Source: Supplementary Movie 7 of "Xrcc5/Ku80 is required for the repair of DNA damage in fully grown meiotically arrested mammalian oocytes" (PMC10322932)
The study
The authors delete Xrcc5, which encodes the DNA end-joining protein Ku80, in mouse oocytes. They damage the DNA of fully grown, meiotically arrested oocytes with etoposide, which causes double-strand breaks, and test what Ku80 does in repair and in later maturation.

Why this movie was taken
It is the wild-type (Xrcc5 fl/fl; Gdf9 +/+) member of a pair at 50 µg/ml etoposide; the partner movie shows Xrcc5-cKO oocytes. Fully grown germinal vesicle (GV) stage oocytes, stripped of surrounding cells, were kept arrested with IBMX during 3 h in etoposide, then released from arrest and filmed during in vitro maturation. The view is a single bright-field panel of a group of separate oocytes, in grey levels, with no fluorescent marker visible. Images were taken every 5 min; the file contains many repeated frames. No clock or scale bar is visible in the frames supplied.

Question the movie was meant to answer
How do wild-type oocytes exposed to this dose behave after release from arrest, including whether and when the germinal vesicle (nucleus) breaks down, and what is their overall morphology?

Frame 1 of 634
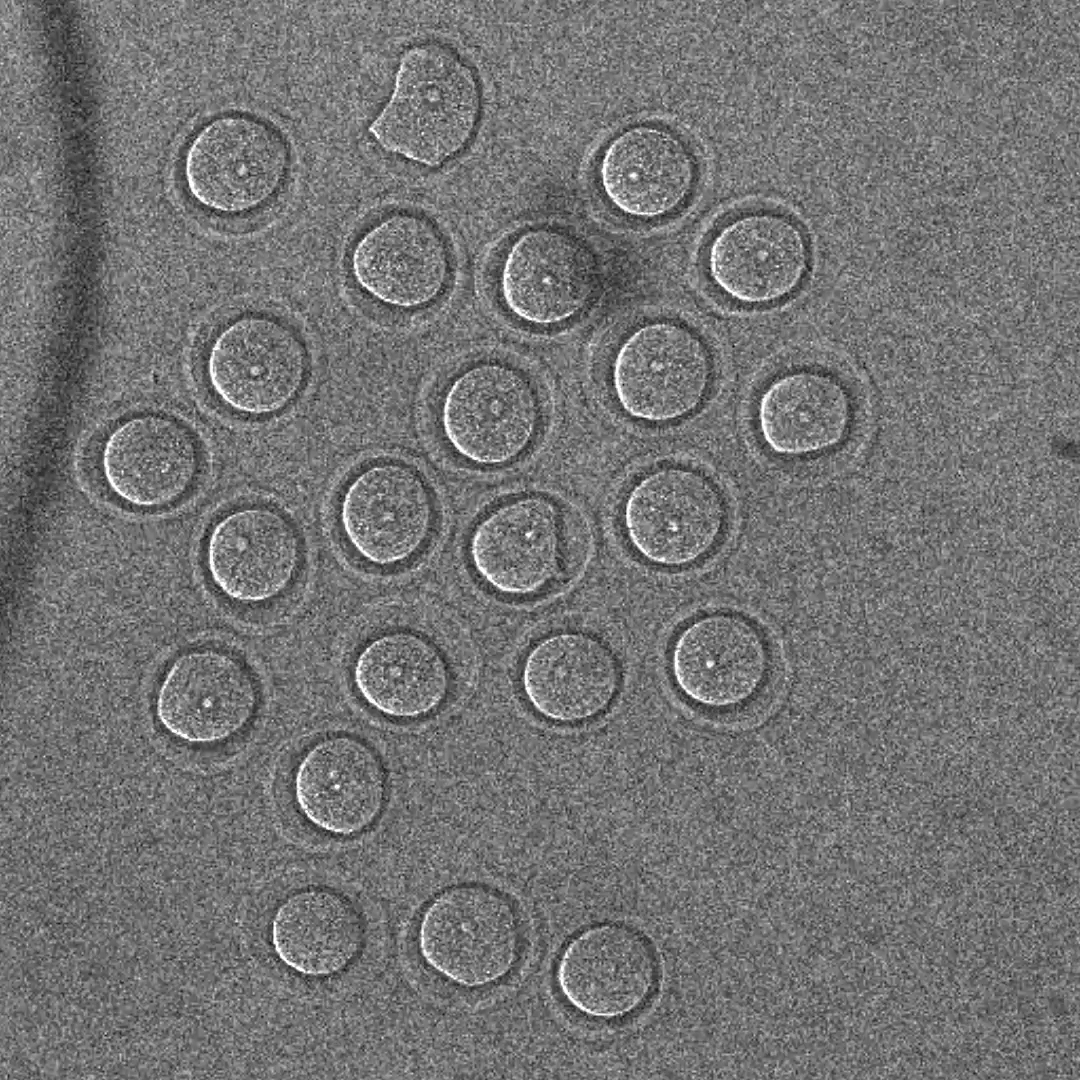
These are fully grown mouse oocytes, each a single large cell inside its zona pellucida, the glycoprotein coat seen here as a faint ring. They are held in prophase I, with chromosomes enclosed in the germinal vesicle around a large, transcriptionally quiet nucleolus. High cAMP, maintained until now by IBMX, keeps CDK1-cyclin B inactive. Once IBMX is removed, cAMP falls, CDK1 activates, and the envelope and nucleolus disassemble; in healthy mouse oocytes this usually takes about an hour, with polar body extrusion many hours later. Etoposide traps topoisomerase II on cut DNA and leaves double-strand breaks. GV oocytes are known to have a weak G2/M checkpoint (PMC4659839), so the test is whether damaged cells with intact Ku80 delay, stay arrested or resume meiosis.

Most of the 23 oocytes are probably still at GV stage: a compact refractile spot, most likely the nucleolus, is visible in many, central in some and off-centre in others. The envelope itself is barely resolved, so the nucleolus is the better guide. No polar body is evident. Most cells are rounded and look intact. The topmost one is angular, with concave faces inside a round but very faint zona, and another near the centre is flattened away from its zona. Handling, pre-existing damage or a clear bleb pressing on the cell could each do this.

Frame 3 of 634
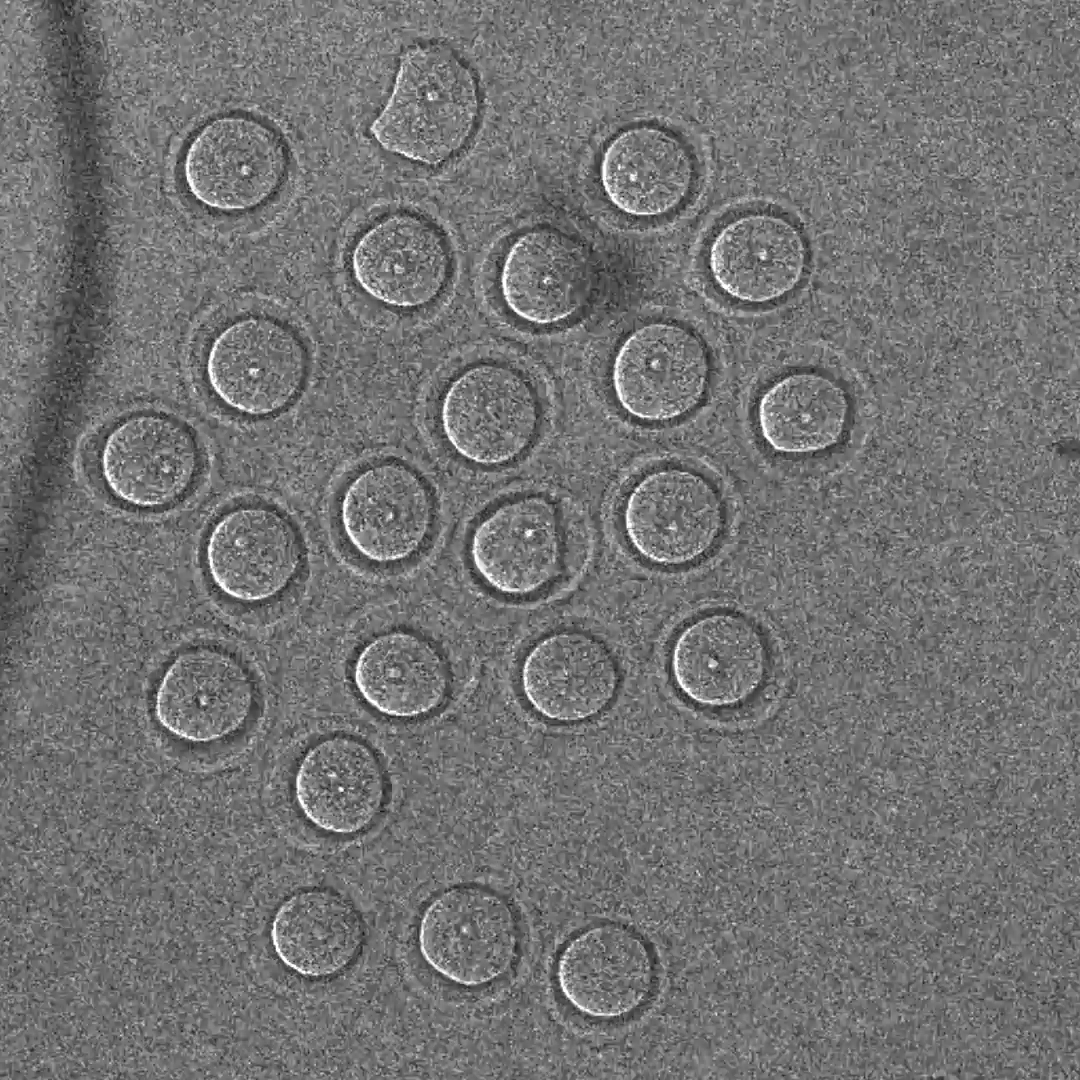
The oocytes are still holding prophase arrest, with no convincing germinal vesicle breakdown in this single step of about five minutes. The nucleolus-like spot persists at nearly the same place in most cells, including the angular one and the one flattened away from its zona, so their abnormal shape has not visibly brought nuclear disassembly with it. In a few oocytes the spot is easier to see than before, and in one near the middle of the group it is fainter. These differences are within what image noise and small focus changes could produce, so I would not read them as nucleolar assembly or dissolution.

This stability is expected so early: even in undamaged oocytes, cAMP must fall and CDK1-cyclin B activity must build before the envelope gives way. It therefore cannot yet tell us whether the DNA breaks are delaying entry into meiosis.

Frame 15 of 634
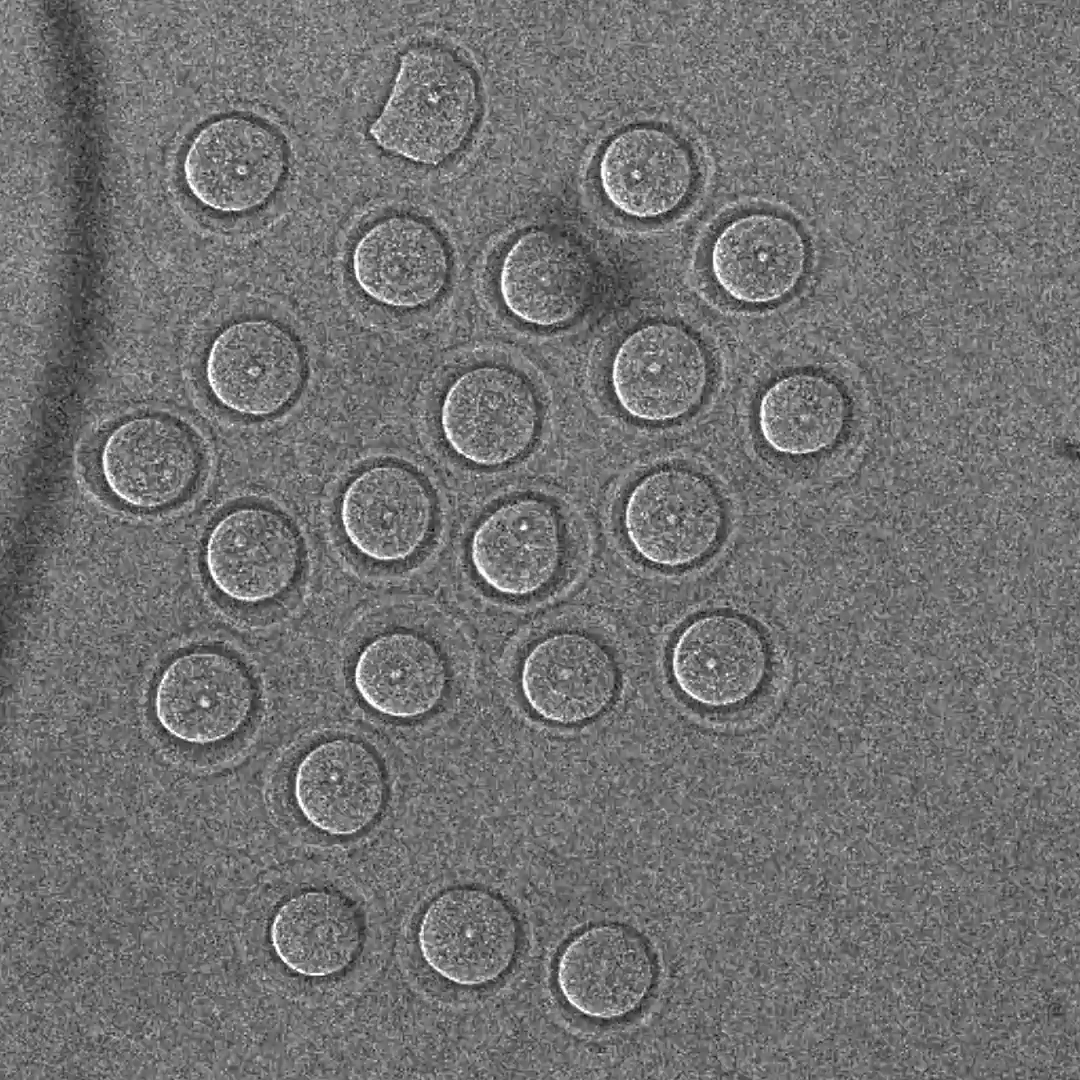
The oocytes are still in prophase arrest about 20 minutes into filming, but several are regaining a rounded shape. The cell that was flattened away from its zona gradually loses its straight face and sharp corners, and the smaller oocyte at the right edge of the group, truncated on one side, also becomes nearly circular. The cortex and plasma membrane are probably relaxing after handling, driven by actomyosin tension, volume recovery in the new medium, or both; bright-field cannot separate these. Such recovery makes lasting damage less likely for the flattened cell, whereas the angular topmost oocyte stays misshapen.

Nucleolus-like spots persist in most cells, including those that rounded up, so this shape change does not require germinal vesicle breakdown. A few spots fade or sharpen, but not steadily enough to show nucleolar disassembly. It is still too early to call a delay.

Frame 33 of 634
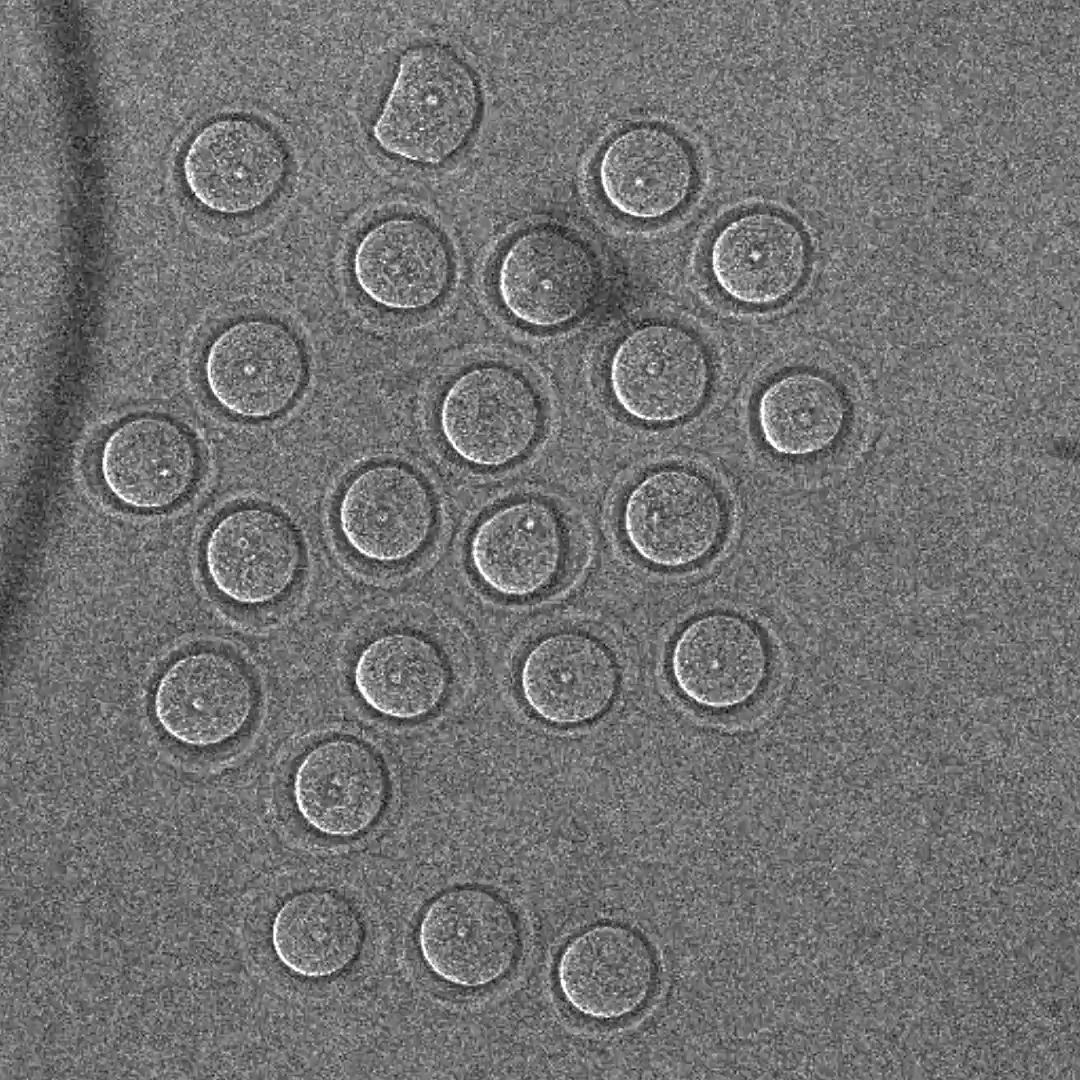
Most oocytes still appear to be in prophase arrest about 40 minutes into filming. Nucleolus-like spots remain in the majority, both central and off-centre, so there is no sign of a coordinated wave of germinal vesicle breakdown. The faint spot in the central oocyte comes and goes rather than being lost progressively, and the lowest oocyte already lacked a clear one, so neither is good evidence of breakdown.

Some spots shift by several micrometres within rounded, stationary cells. The nucleus may be jostled by the actin-rich cytoplasm, as is known in mouse GV oocytes, or the nucleolus may be moving inside it; focus could add to this.

Shape recovery has largely stalled: the oocyte set off-centre in its zona keeps a flattened side, and the angular cell relaxes only slightly. Both keep their spots. Arrest at this point is not evidence of a damage checkpoint, because most untreated wild-type oocytes in the same study also keep their spots this long, although the two movies may not start at exactly the same time after IBMX removal.

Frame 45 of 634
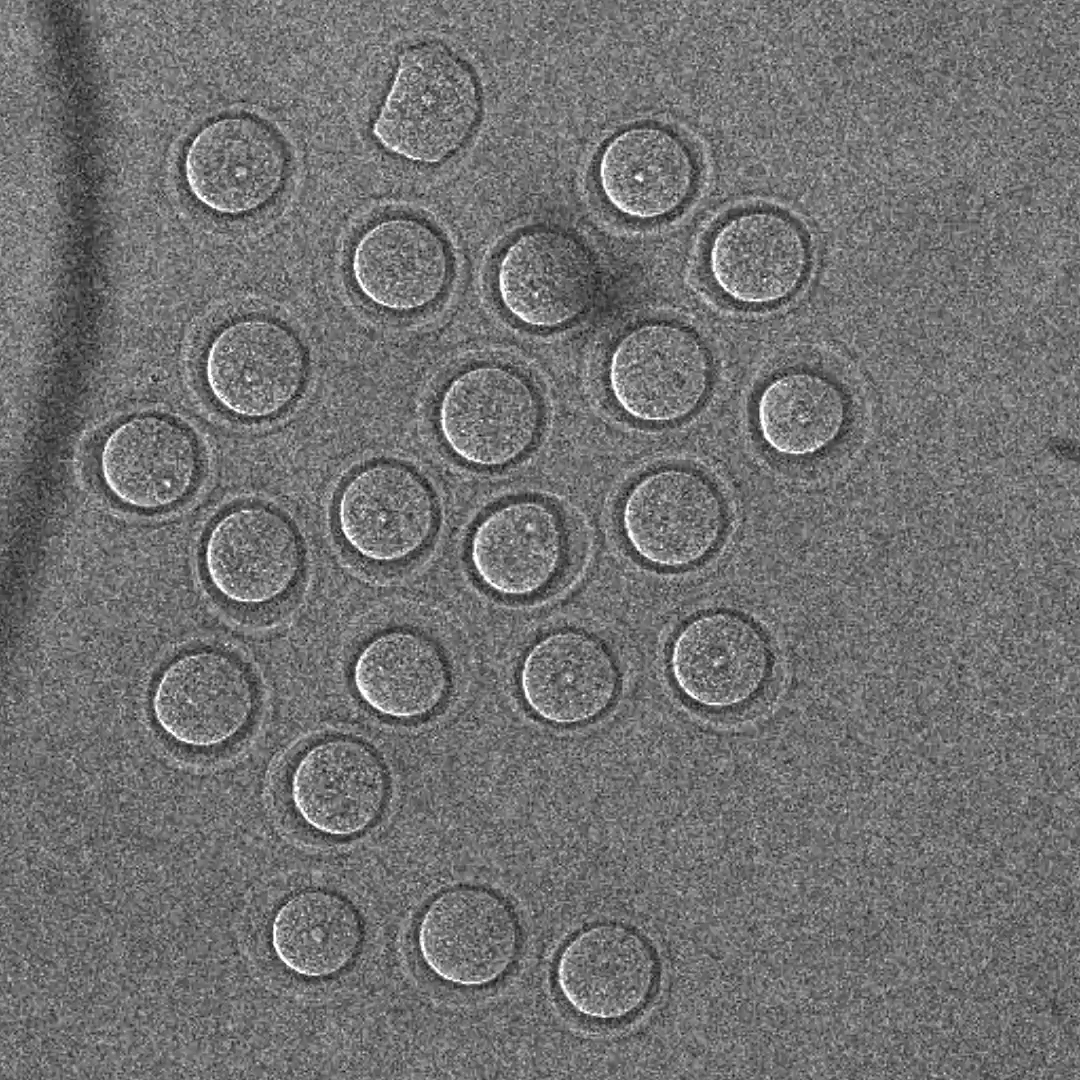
Meiosis appears to be resuming in a subset of oocytes, asynchronously, between about 40 and 55 minutes of filming. The nucleolus-like spot vanishes and stays gone early in the middle cell of the lowest row, then in one left of the group's centre and in cells below and right of the centre. Two oocytes toward the upper right lose theirs only near the end, so those are provisional. The central oocyte now stays without a clear spot, so its earlier flickering may have been the start of this rather than noise.

CDK1-cyclin B has probably crossed its activation threshold in these cells, phosphorylating lamins, nuclear pore proteins and nucleolar components. The envelope is not resolved, so germinal vesicle breakdown is inferred. About half the group keep a spot, including the oocyte off-centre in its zona, while neighbours in the same medium lose theirs, which suggests each cell sets its own timing. Etoposide has therefore probably not imposed a uniform G2/M block. In untreated wild-type oocytes of the same study about two-thirds have lost the spot by this time, so any general delay is small.

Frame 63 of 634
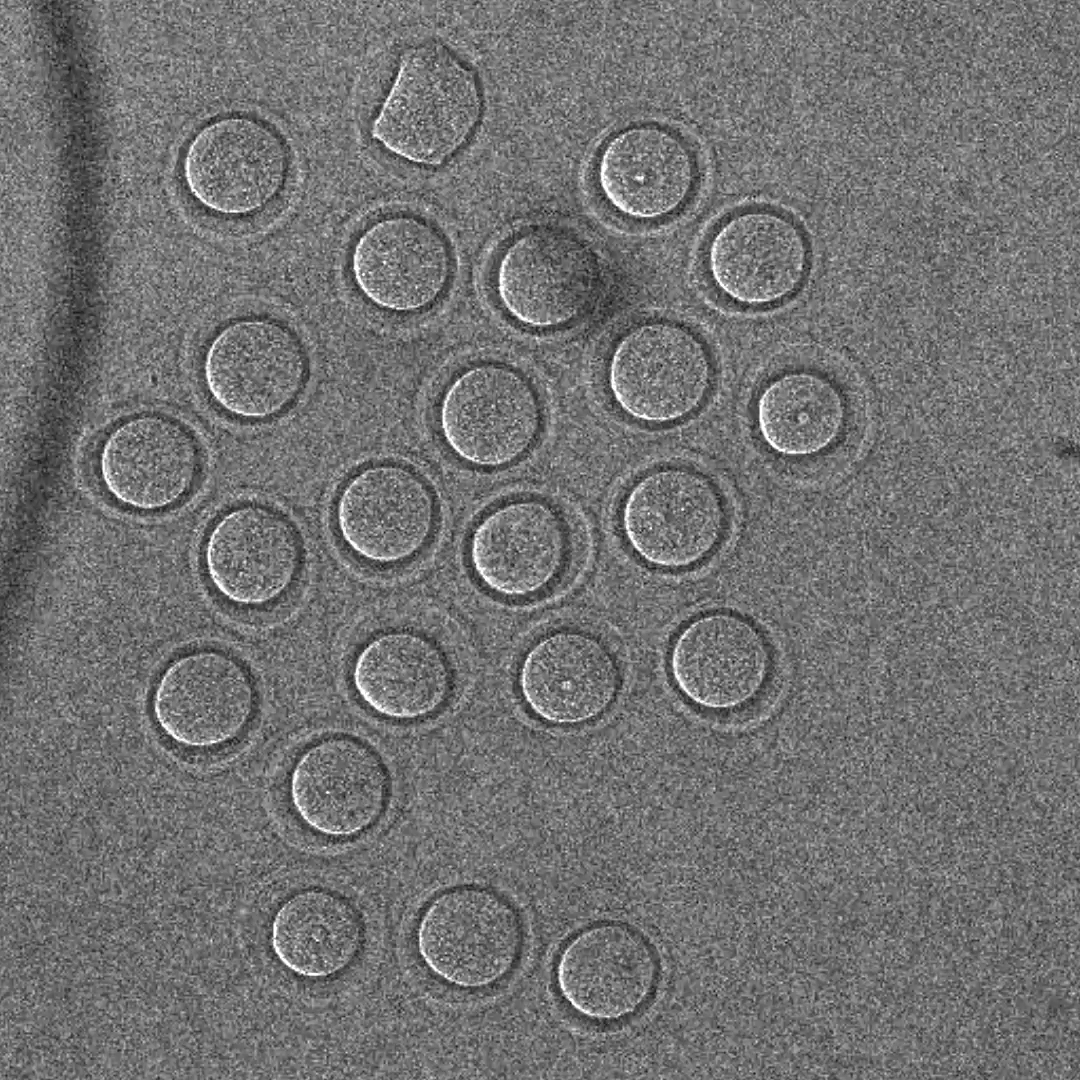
Most of the oocytes now appear to have resumed meiosis. The nucleolus-like spot is lost from nearly all those that still had one, including the off-centre cell and the angular one, while the oocyte beside the droplet edge keeps a strong spot for much of the interval before it fades. The upper-left cell loses its spot only at the end, so that loss is provisional. Three of about 23 oocytes keep a clear spot, and a fourth, in the lowest row, keeps a faint one.

This spread probably reflects when each cell crosses its CDK1-cyclin B threshold. Germinal vesicle breakdown therefore seems common despite etoposide, consistent with the weak G2/M checkpoint of mouse oocytes. It does not show that the breaks are repaired, nor that Ku80 permits entry.

The off-centre oocyte also rounds up as its spot disappears, perhaps through cortical relaxation or because the nucleus no longer lies against that side. No polar body is visible, as expected this early.

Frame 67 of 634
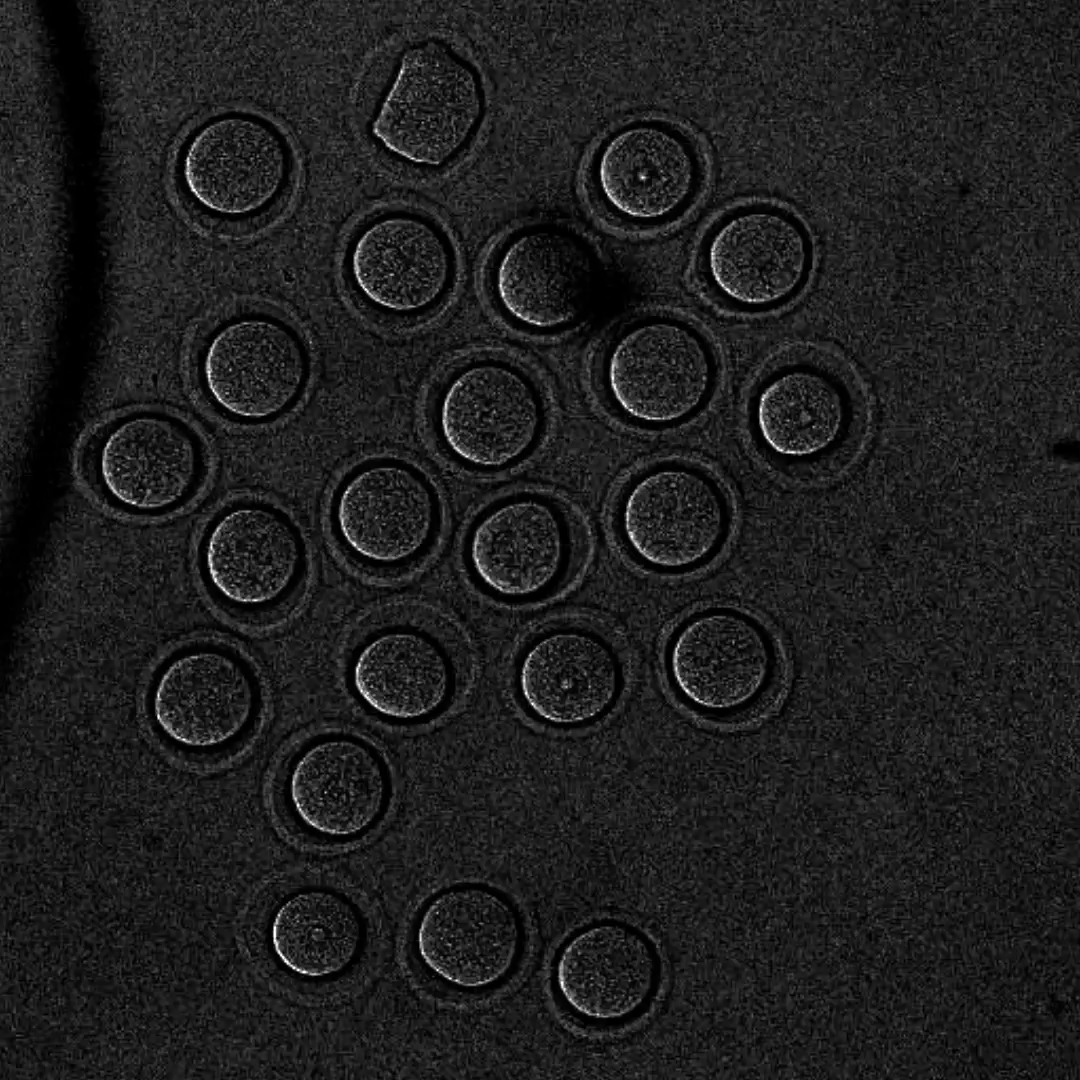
Meiotic state did not visibly change over this single five-minute step. The same three oocytes keep a distinct nucleolus-like spot, and the one in the lowest row keeps its faint spot, so these four are probably still at GV stage. No spot returns elsewhere, including in the upper-left oocyte, which modestly supports its provisional germinal vesicle breakdown. The whole field, including the cell-free medium, darkens together, so this is an imaging change rather than a cytoplasmic response to damage.

The zona now stands out around nearly every oocyte, including the angular topmost one. That cell's deformity lies in the oocyte itself, inside a rounded coat, and could reflect cortical forces, membrane damage or an unresolved bleb in the perivitelline space. The others keep smooth outlines and stable sizes, with no fragmentation or shrinkage. The apparent perivitelline space is mostly just easier to see, and no polar body is evident within it.

